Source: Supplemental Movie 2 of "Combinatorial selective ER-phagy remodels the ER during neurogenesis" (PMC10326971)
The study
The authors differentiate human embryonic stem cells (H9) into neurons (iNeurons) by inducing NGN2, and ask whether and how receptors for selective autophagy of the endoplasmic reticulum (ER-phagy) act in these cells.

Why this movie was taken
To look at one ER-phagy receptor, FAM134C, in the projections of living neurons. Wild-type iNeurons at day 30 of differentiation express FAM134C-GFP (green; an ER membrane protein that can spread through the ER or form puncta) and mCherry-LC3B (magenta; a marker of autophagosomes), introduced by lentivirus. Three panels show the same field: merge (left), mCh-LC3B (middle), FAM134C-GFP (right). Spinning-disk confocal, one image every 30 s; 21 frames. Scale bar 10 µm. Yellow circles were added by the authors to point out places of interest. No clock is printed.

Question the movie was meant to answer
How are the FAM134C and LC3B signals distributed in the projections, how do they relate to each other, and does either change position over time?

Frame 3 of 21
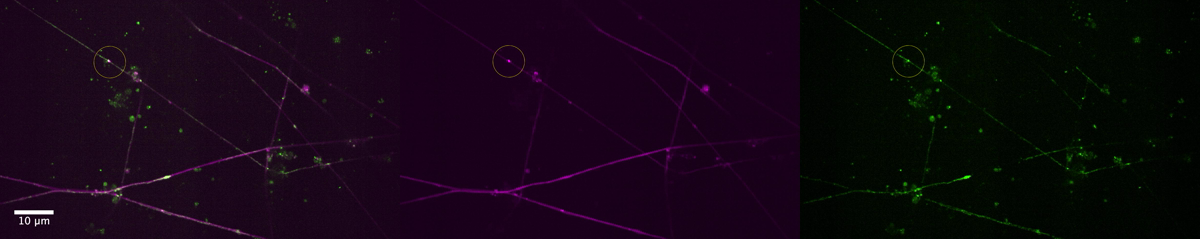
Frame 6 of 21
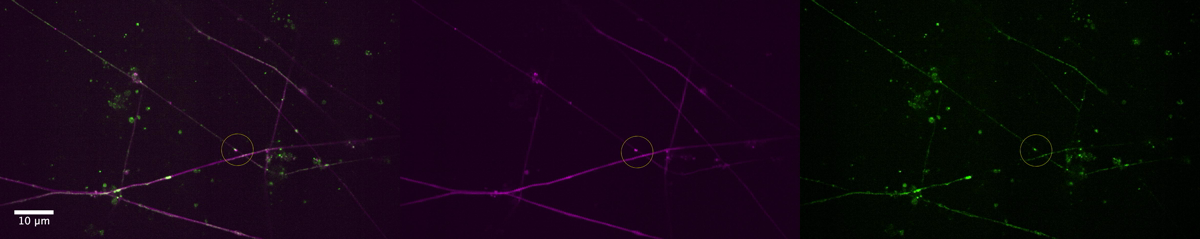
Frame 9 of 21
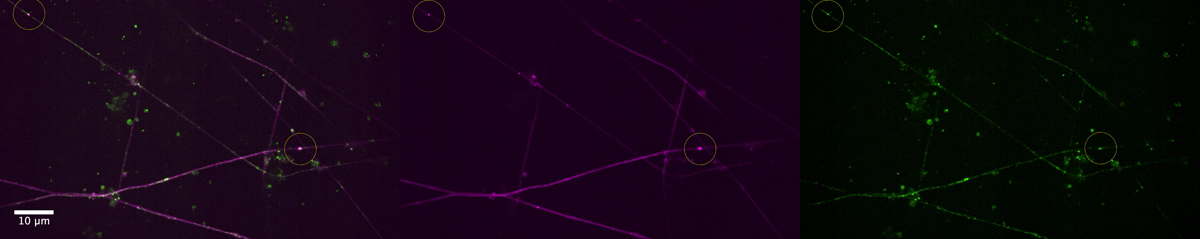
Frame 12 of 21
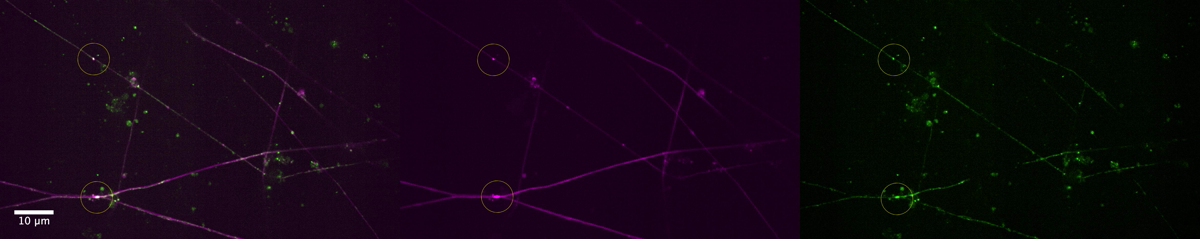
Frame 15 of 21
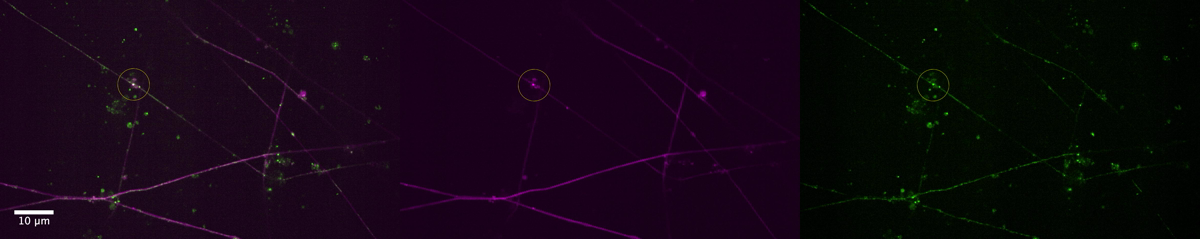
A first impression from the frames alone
FAM134C leaves the same stretch three times and refills, while LC3B stays continuous. Seen: a sharply bounded loss of FAM134C over about 10-15 µm recurs at one site (about frames 2-8, 11-12 and 18-19). Each refills within one or two images, and LC3B and fixed FAM134C spots persist. The bright patch at the gap edge fades around the first refill. Established: axonal ER is generally described as a continuous, thin tubular network, and ER gaps are known when ER-shaping proteins are missing. Inference: axial ER may break repeatedly at a weak point, with the patch being membrane piled up at a retracted end. FAM134C overexpression, which can drive membrane curvature and fragmentation, could cause this. Receptor redistribution without ER loss is equally open.

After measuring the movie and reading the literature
ER-marker gap in a neurite opens and refills
In one movie of living human neurons, a tagged endoplasmic reticulum protein vanished from a 10-15 µm stretch of one neurite and came back three times in ten minutes while the neurite itself stayed intact; whether the membrane itself broke was not tested.

What cannot be tested comes first: there is one ER marker, no FRAP, no second ER protein and no expression control, so a break in the membrane is inferred, not shown.

The observation itself is correct. In a projection the ER is usually a few thin lengthwise tubules, described as continuous. After registering frames and following the neurite in LC3B, FAM134C-GFP is missing from about 10-15 µm of the thick neurite in frames 2-8, 11-12 and 18-19 (partly so in frames 4 and 11), and returns within one 30 s interval in 3 of 3 episodes. Most gap frames are at background level. LC3B at the same pixels is 47.5±2.0 with a gap and 48.4±2.6 without, so the neurite is intact. Bleaching and repeated frames are excluded.

The gap is not one fixed break. Its left half refills in frame 4 and empties in frame 5; frame 2 is empty in the middle and right, frames 11 and 18 in the left. A second neurite has a 6 µm gap in frames 3-4. That makes 2 of 5 testable neurites; planted gaps were always recovered in all five.

The likeliest reading, about 55%, is interruption and rejoining of axial ER. Against it, the signal lost at gap 3 does not turn up nearby (-1161 in the gap, -53 around it), and it returns without being taken from nearby. The segment beyond the gap brightens in gaps 2-3 but not gap 1; over all gaps the test is negative (p=0.36). So FAM134C moving within continuous ER (27%) or ER shifting in depth (10%) stay open. The bright patch as a retracted end fits gap 1, but by gap 3 it has almost gone. A FAM134C/LC3B punctum passes at 1 of 3 openings. Whether added FAM134C is the cause is untested: reticulon overexpression causes ER fission but also slows retraction in COS-7 cells.

Two other movies gave no gap: TEX264 is short and partly dim, the other has no usable neurite. The preprint, Fig. 2, Extended Data Figs. 2 and 3 and the journal text use this field only for moving puncta.

The nearest paper found true ER gaps in mutant fly axons, one of which closed while another opened, and suggests transient gaps in wild type. A review proposes breakage and repair. What is left as new is repetition in a human neurite, seen with one overexpressed marker. A lumen marker imaged every second, with endogenous FAM134C, would decide.

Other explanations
1. FAM134C leaves this stretch while the ER stays continuous: about 27%. For: one marker only; signal lost at gap 3 does not appear nearby. Against: near-background loss over 10-15 µm with sharp ends and return within 30 s; the frame 4-5 advance and withdrawal looks like a moving structure (inference).
2. Depth or focus: about 10%. For: Methods do not say whether live frames are single-plane; a bundle could hold ER that shifts in depth apart from cytosolic LC3B; total signal in the path drops 12-14% at openings 1 and 3, as loss from the plane would give. Against: LC3B at the same pixels differs by under 2% on average, ends are sharp, the rest stays in focus.
3. A passing autophagosome clears or cuts the ER: about 5%. For: one FAM134C/LC3B punctum crosses between frames 10 and 11 as gap 2 appears, 1 of 3 gaps. Against: none seen at the openings of gaps 1 and 3, though 30 s sampling could miss one.
4. Bleaching, compression, repeated or altered frames: under 3%. Field mean is steady, no frame repeats, and refilling excludes bleaching.

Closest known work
NEAREST: PMC5576921 (opened; fly axons). Triple reticulon/REEP mutants have ER gaps shown by FRAP to be physical breaks; 7 of 8 were stable over 200 s and one closed as a 5 µm ER piece moved and opened another; EM shows some discontinuity in about 10% of axons including wild type, which the authors say could be short transient gaps. Same: an axonal ER gap that closes and reopens with the axon intact. Left as new: repetition (3 times) at one region, 10-15 µm length, human neuron with intact ER-shaping genes; but with added FAM134C-GFP and without their proof of a break.
PMC7025499 (opened; review): proposes continuous fusion and breakage with repair; lists ER discontinuity after VAPB knockdown.
PMC2668765 (opened): reversible ER fission in hippocampal neurons after glutamate/NMDA; spontaneous fission then fusion mentioned as unpublished.
PMC6876568 (opened): fly reticulon overexpression causes fission of ER tubules in COS-7 cells; also slows retraction of cut branches, which speaks against fast retraction if FAM134C acts alike.
PMC8447607 (abstract only): FAM134C can induce ER fragmentation on autophagy induction or stress.
PMC11316074 (opened in passages): FAM134B/C loss alters axonal ER in mice; my word search returned no passage on live gaps.
PMC11338522 (opened): few narrow axonal tubules, continuous in appearance.

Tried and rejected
Fixed-line kymograph: rejected, drift moved the neurite off the line. Conservation of patch plus gap, and of the wider neurite: not met. Brightening beyond the gap as sign of recoil: negative over all gaps, positive only for gaps 2-3. Brightening on the near side: none (p=0.65). Unique weak point: weakened. Autophagosome trigger: 1 of 3 gaps. TEX264 movie as control: no gaps but underpowered and a different protein. The frame 18 LC3B puncta lie where the diagonal neurite crosses, so not counted.

